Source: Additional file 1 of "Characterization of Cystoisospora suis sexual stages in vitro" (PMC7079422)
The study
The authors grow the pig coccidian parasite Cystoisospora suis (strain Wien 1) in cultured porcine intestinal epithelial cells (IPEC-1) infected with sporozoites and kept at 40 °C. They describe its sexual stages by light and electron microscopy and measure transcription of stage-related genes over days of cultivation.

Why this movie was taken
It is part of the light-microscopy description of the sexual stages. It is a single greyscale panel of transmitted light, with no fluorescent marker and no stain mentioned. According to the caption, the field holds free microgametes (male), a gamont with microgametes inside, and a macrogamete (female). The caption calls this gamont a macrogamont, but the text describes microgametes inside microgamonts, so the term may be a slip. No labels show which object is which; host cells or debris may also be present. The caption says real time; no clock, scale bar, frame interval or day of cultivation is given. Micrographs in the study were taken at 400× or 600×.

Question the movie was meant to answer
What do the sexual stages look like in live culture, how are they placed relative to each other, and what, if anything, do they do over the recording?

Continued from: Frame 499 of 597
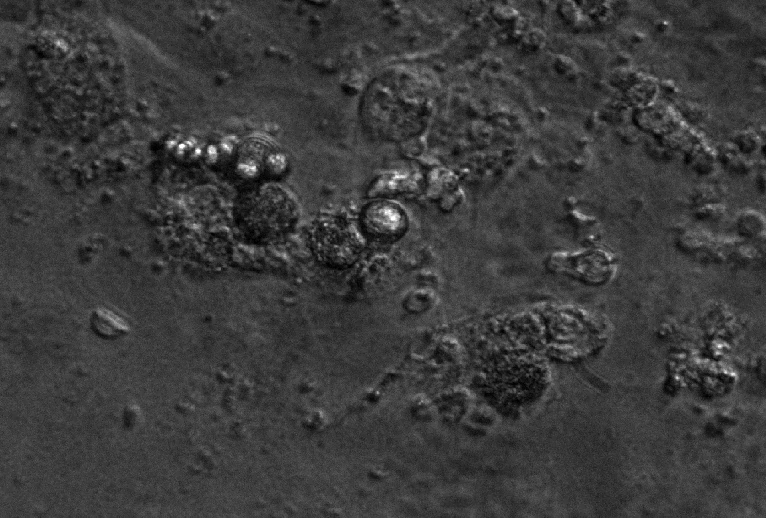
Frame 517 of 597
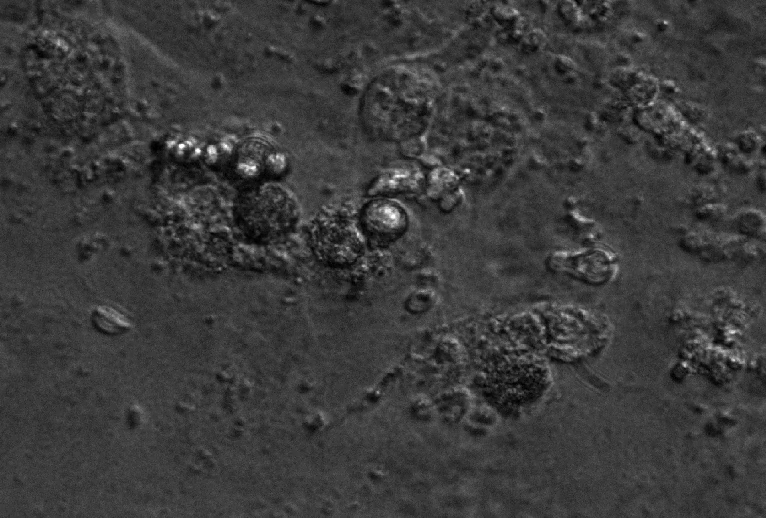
The medium flow keeps tumbling the granular clump, and the small bodies beside the granular body in the upper-left cluster continue to shift in place, their curved row opening and closing into small loops. Whether they drive this themselves or are shaken as tethered granules cannot be told from the steps seen.

The clump moves up and right while its compact lower part opens into an uneven, branching profile, and a small round body comes to stand out at its lower edge, glinting midway and then darkening as it turns. The neck does not part, and the two portions look more broadly joined, which favours one cohesive, rolling aggregate of probable host-cell remnants.

The spindle-shaped body rolls from its broader face back to a narrower, tapered one with its lengthwise ridge, again without gliding. This repeated return fits rocking on a loose attachment, although weak zoite twisting remains possible. The small lower-left body creeps slightly with the flow.

The putative macrogamete, the compartment of elongated bodies and the pear-shaped cell are unchanged. The curved strands keep their course without a beat, and no microgamete release or fertilisation is visible.

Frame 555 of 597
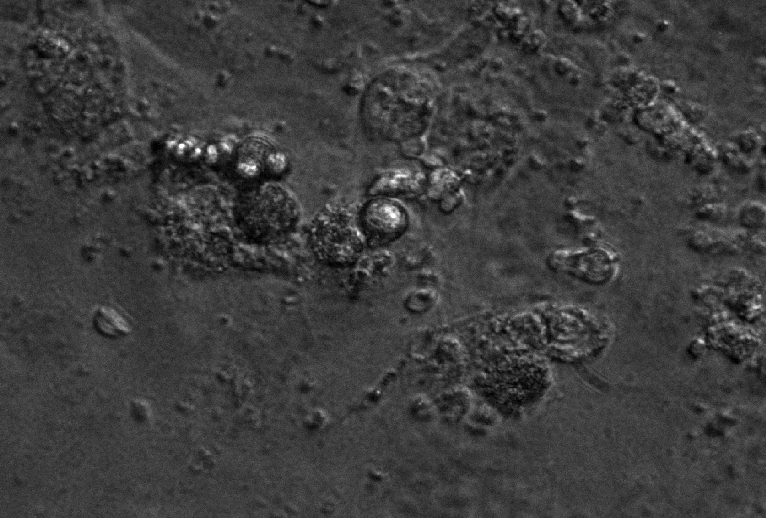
The small bodies in the upper-left cluster draw into two ring-like groups against the underside of the granular body, still flickering and exchanging shape within a few frames. They could be microgametes clustered there, or granules and vesicles held in residual material; no body is seen entering or leaving.

The medium flow carries the granular clump onward, right and upward, while its rolling makes the branched lower part more compact and rounded. The small round body at its lower edge travels with it, still joined by a bright point, and the upper granular part also follows. This supports a cohesive aggregate of probable host-cell remnants. The membranous remnant's round body and the small lower-left body creep upward in the same general direction, the latter blurring as it probably tips or leaves focus.

The spindle-shaped body swings to a steep, broader face early on, then tips partway back by the end, with almost no travel. A loosely attached zoite rocking in the current still explains this best.

The curved strands hold their course without a beat. The putative macrogamete and compartment of elongated bodies are unchanged, with no visible microgamete release or fertilisation.

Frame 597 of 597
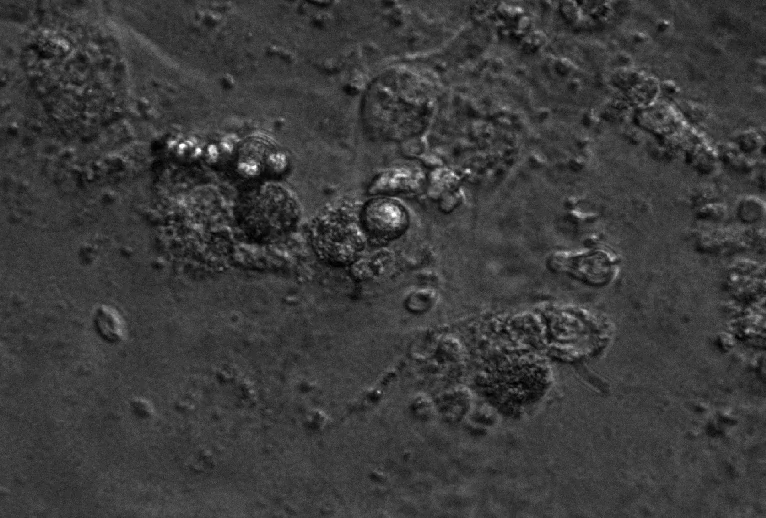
The medium flow keeps carrying loose host-cell remnants, while the small bodies beside the granular body in the upper-left cluster are still in motion as the recording ends. They have drawn into a compact group against that body, below the refractile sphere, and no resolved swimmer has left it. The granular clump moves right and slightly up, its small round body still joined to its lower edge, until part of it passes out of view. The membranous remnant's round body creeps up slightly, and the small lower-left body tips into a longer, tapered profile.

The spindle-shaped body holds its oblique pose at first, then turns late to stand much steeper, presenting a broad oval face with a lengthwise ridge. It barely travels, so a loosely held zoite rolling in the current fits best, although active twisting is possible. It looks too large for a microgamete of this species, described as a small round body with two opposing flagella (PMC8993856).

In the lower cluster the putative macrogamete, the compartment of elongated bodies and its unbeating strands end as they began. Male activity is more plausible in the upper-left group, but directed swimming, release and fertilisation remain undemonstrated.

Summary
In coccidia, microgamonts bud off flagellated microgametes, which must reach and fertilise large, reserve-filled macrogametes; the zygote then becomes an oocyst. Here, presumed sexual stages of *Cystoisospora suis* lie in a badly damaged epithelial layer. The main persistent local activity is in the upper-left cluster. From frame 1 to 597, many small bodies shift and rearrange between a bead-edged granular body and a smooth refractile sphere, without dispersing. In the lower cluster, a densely granular round body, probably a macrogamete, and a neighbouring compartment of elongated bodies stay essentially unchanged.

Long-range movement is passive. By frame 55 a membranous remnant, probably from a lysed host cell, loses its visible link to the cluster and drifts away. A granular clump enters before frame 131, rolls past and is leaving by frame 597. Out-of-focus bodies cross much faster throughout, mostly up and right, including a banded one that keeps a straight, steady course from about frame 198 to 240. They probably ride in quicker medium above the substrate. The clump may briefly adhere to the curved strands near frame 391, separating by frame 437. One spindle-shaped body rocks repeatedly without travelling, most widely between frames 193 and 299 and again before 597. Frame interval is unknown, so no speeds can be given.

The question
The movie answers this partly. It shows plausible forms and placement: large granular bodies in both clusters, a compartment of elongated bodies beside one, and small moving bodies beside another. In this species, microgametes have been seen revolving around a residual body, and macrogametes are distinctly granular (PMC3702598), so the upper-left group could be a microgamont with microgametes, or microgametes beside a female. Without labels or resolved flagella, these identities remain tentative.

What the stages do is less certain. The small bodies move continually, but their steps look random and are about as large as the jiggle of isolated particles, with no clear beat rhythm. Active microgametes and thermally shaken, tethered granules both remain possible. No body is seen leaving the group or fusing. The elongated bodies and the curved strands in the lower cluster show no activity.

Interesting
1. The small bodies between the granular body and the sphere are far more active than the still stages beside them (frames 1, 131, 548 and 597). They may be microgametes held near a residual body or a female, or loose granules. Confidence in the activity is high, in its cause low. Faster imaging at higher magnification, with tubulin and DNA labels and fixed or flagellar-inhibited controls, would test this.

2. The spindle-shaped body turns repeatedly but stays in place while debris passes (frames 193, 299 and 597). It is probably a zoite held loosely and rocked by flow, or twisting weakly; it looks too large for a microgamete. Confidence in rotation is high, in cause low. Stopping the flow, then comparing live cells with actin-inhibited or fixed ones, would help.

3. The smooth refractile sphere touching the granular body keeps its form throughout. It might be an early oocyst, a swollen dying cell or a lipid-rich body. Confidence is low. Oocyst-wall autofluorescence, lipid and viability stains, and longer imaging for sporulation would help.

